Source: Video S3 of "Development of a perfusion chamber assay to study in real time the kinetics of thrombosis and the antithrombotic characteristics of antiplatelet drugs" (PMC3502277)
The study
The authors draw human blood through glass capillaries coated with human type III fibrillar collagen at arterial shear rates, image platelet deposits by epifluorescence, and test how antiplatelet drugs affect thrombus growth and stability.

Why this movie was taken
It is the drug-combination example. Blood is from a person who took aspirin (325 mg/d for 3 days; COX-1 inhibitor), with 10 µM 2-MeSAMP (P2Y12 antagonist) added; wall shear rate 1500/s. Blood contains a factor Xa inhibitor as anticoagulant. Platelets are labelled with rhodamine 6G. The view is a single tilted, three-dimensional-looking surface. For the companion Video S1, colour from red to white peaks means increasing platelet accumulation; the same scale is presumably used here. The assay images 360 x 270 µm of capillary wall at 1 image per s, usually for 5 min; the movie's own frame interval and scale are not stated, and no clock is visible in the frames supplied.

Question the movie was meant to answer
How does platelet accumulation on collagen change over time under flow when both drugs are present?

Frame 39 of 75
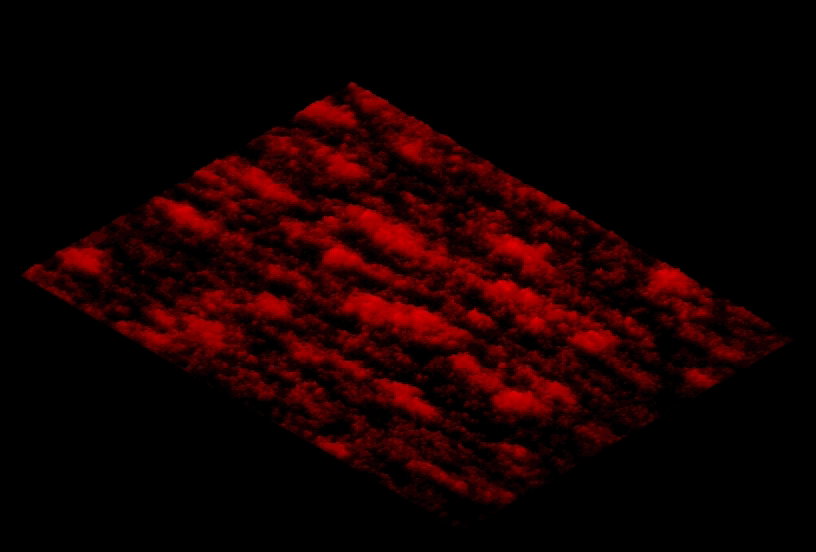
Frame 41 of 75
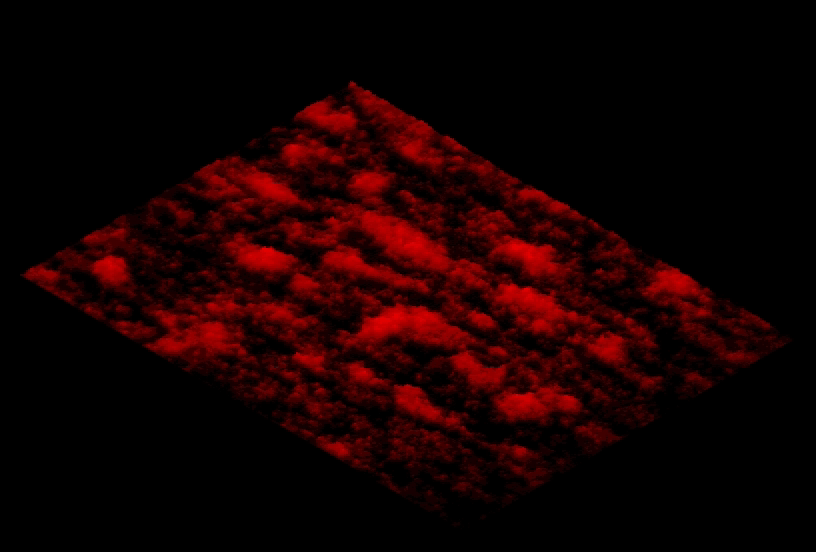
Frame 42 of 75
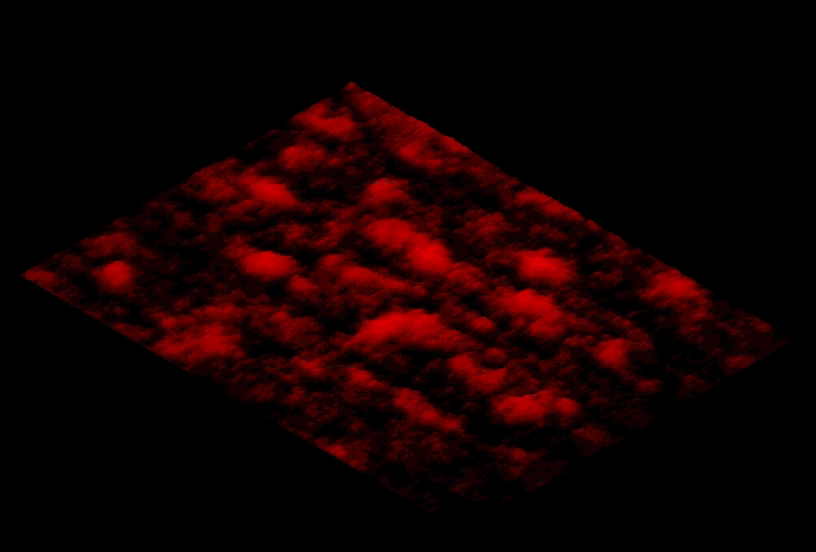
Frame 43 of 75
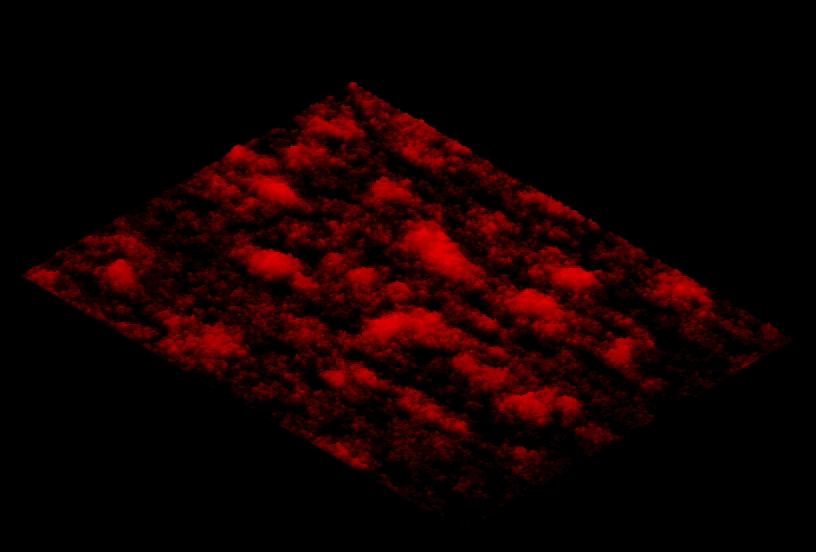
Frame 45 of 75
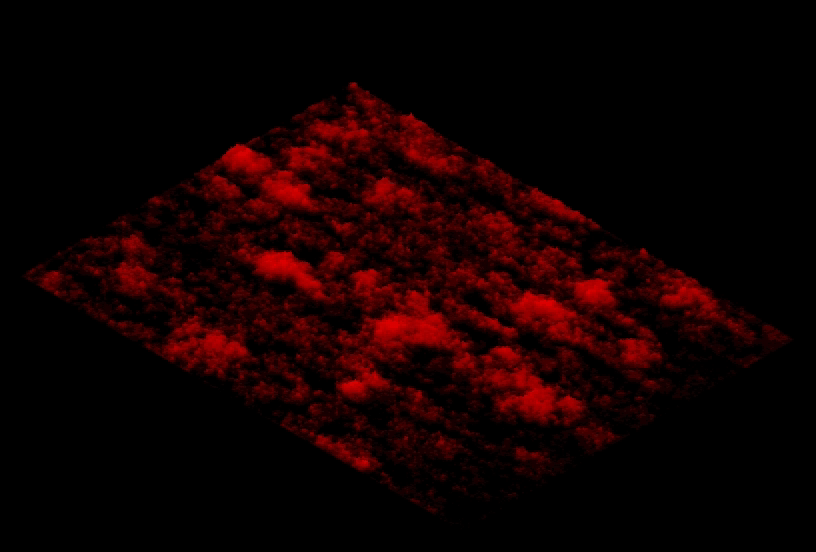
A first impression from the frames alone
Losses arrive as a wave, making the deposit rise, collapse and partly rebuild. Seen: almost all raised aggregates fail within a limited run of frames, at different moments and places, after a long period of growth; recovery is weak. Inference: aggregates of similar age may reach a common height at which drag exceeds bond strength, giving a load-and-fail cycle. Other explanations are fading of transient P2Y1- or GPVI-driven activation, collisions by moving aggregates, or a flow disturbance. The staggered timing argues against one flow jump. The companion P2Y12-blocked movie also has an early main wave of loss.

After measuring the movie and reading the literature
Drug-weakened clots grow, slide, then wash away
With aspirin plus a partial block of the ADP receptor P2Y12, platelet clumps grow on collagen, begin to creep downstream, and are almost all lost within a limited stretch of frames before a slight rebuild; the paper itself reports this growth followed by embolization.

What could not be tested, or failed, first. There is one movie per condition, no pump pressure, no clock and no height calibration. The proposed mechanism, clumps of similar age reaching a common breaking height, failed both tests it needs in this movie: neither a clump's height nor its onset time predicts when it goes, and age at loss is more spread than the loss frame itself. Brightness as height, merging peaks and crude onsets limit power.

The observation itself is sound. Mean signal peaks at frame 41 and halves by frame 63; the bright raised area falls by 99% and regains about 9% of its peak. Of 51 clumps tracked from frame 34, 49 were lost by frame 60 and two reached the margin; 80% of losses fall between about frames 40 and 53. Position along the flow axis does not predict timing, so 'wave' is right only in time. P2Y12-blocked blood lost 69 of 71; untreated blood lost 0 of 86. Frame 42 is a blurred, briefly displaced frame that exaggerates a dip but cannot explain losses continuing to frame 57.

One detail is extra. The field creeps along the clumps' long axis: in this movie 0 of 12 tiles moved over 0.5 px per frame early, 8 at frames 38-40 and 11 at 43-47; P2Y12-blocked blood reached 12 of 12; untreated blood 0 of 12. An imposed shift was recovered, so the measure works. Against it as a cause: single clumps sped up before loss in 30 of 44 here but only 27 of 58 in the P2Y12 movie, and creep persisted there after the collapse.

The best explanation is drug-weakened cohesion followed by embolization. Untreated clumps become much brighter and hold, so drag alone is not enough. Integrin deactivation and the role of collisions are inferred.

The paper already says this. It states that low-dose 2-MeSAMP with aspirin reproduces the formation and embolization seen with full P2Y12 block, cites this movie, calls the process cyclic, and links stability to size and flow. Figure 2D shows the deposit high at 200 s and collapsed at 250 and 300 s. Figure 4 shows dethrombosis on adding the drug. All five figures were viewed; Additional file 1 was not available. PMC2853564 and PMC8745592 report P2Y12-dependent embolization and disaggregation.

Verdict: real and ordinary for this assay. What remains is creep around the time of loss and a loss clock shared across clumps, both needing replicate donors with pressure traces.

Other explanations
1) Common-age, common-height load-and-fail (first reader's inference). The two tests it needs came out against it in S3. Height does not predict loss time (rho -0.12, -0.13, +0.09, all p>0.3; -0.04, p 0.80). Onset time does not predict it either (rho -0.16, p 0.25), and age at loss spreads more (SD 5.8 frames) than loss time itself (SD 4.8); S2 gives rho 0.03, p 0.80, SD 4.0 vs 3.9. FOR: small spread of maximum height (CV 0.17-0.19 S3, 0.13 S2), but no narrower than starting height; weak negative height correlations in S2 (-0.28, p 0.02 in one of three starts) and in fixed-position S3/S2 tests (-0.29, -0.44). Power is limited by intensity as height, merging peaks and crude onset. About 0.1 as a strict rule.
2) Shared fading of activation (P2Y1/GPVI transient). FOR: loss follows the movie clock more than aggregate age or height. AGAINST: no direct evidence. About 0.5 as a contributor.
3) Collisions by sliding aggregates. FOR: field creep rises with loss; merging by eye f41-43. Not separable. About 0.4 as a contributor.
4) Flow or mechanical disturbance. FOR: f42, and a shared clock would also fit a flow change. AGAINST: creep rises before f42, losses continue to f57; S2 collapses with no sideways jump above 1 px at f14-65. Pump pressure cannot be tested. About 0.12 as main cause.
5) Bleaching, focus or scaling. AGAINST: loss local and staggered; sharpness recovers (0.12 to 0.20); S1 brightens. About 0.03.
6) Spatial wave along flow: rho -0.01, p 0.86; modest cross-stream trend -0.31. 'Wave' holds only in time.

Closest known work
PMC3502277 (opened): nearest; same movie, same rise and embolization. Left over: per-aggregate timing, the negative height and age tests, and the field creep. PMC2853564 (opened): P2Y12 blockade or deficiency reduces thrombi and increases embolization over collagen or plaque and in vivo (4-5 fold more emboli); no synchrony or height test in the passages read. PMC8745592 (opened): ticagrelor or indomethacin post-perfusion disaggregates preformed thrombi at 1000/s; inhibitors act after growth. The cyclic process in P2Y12-deficient mice is the source paper's ref 17, seen only as cited.

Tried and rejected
Spatial wave along flow. Age-set loss, which my first draft allowed: rejected as tested. My first draft's 'roughly five-fold creep in both movies' is withdrawn: whole-field values rise about five-fold or more in S3, but only about three-fold in S2, where early drift was already 0.4-0.8 px; tiles give 8x and 3x. Fixed-position failure detection gave some height correlations but mixes sliding with loss. Forward-biased tracking gave spurious S1 displacement. S1 red saturates, so R+G+B was used. Frame-42 disturbance as sole trigger. Literature searches on thresholds, cycles and sliding found no closer match.

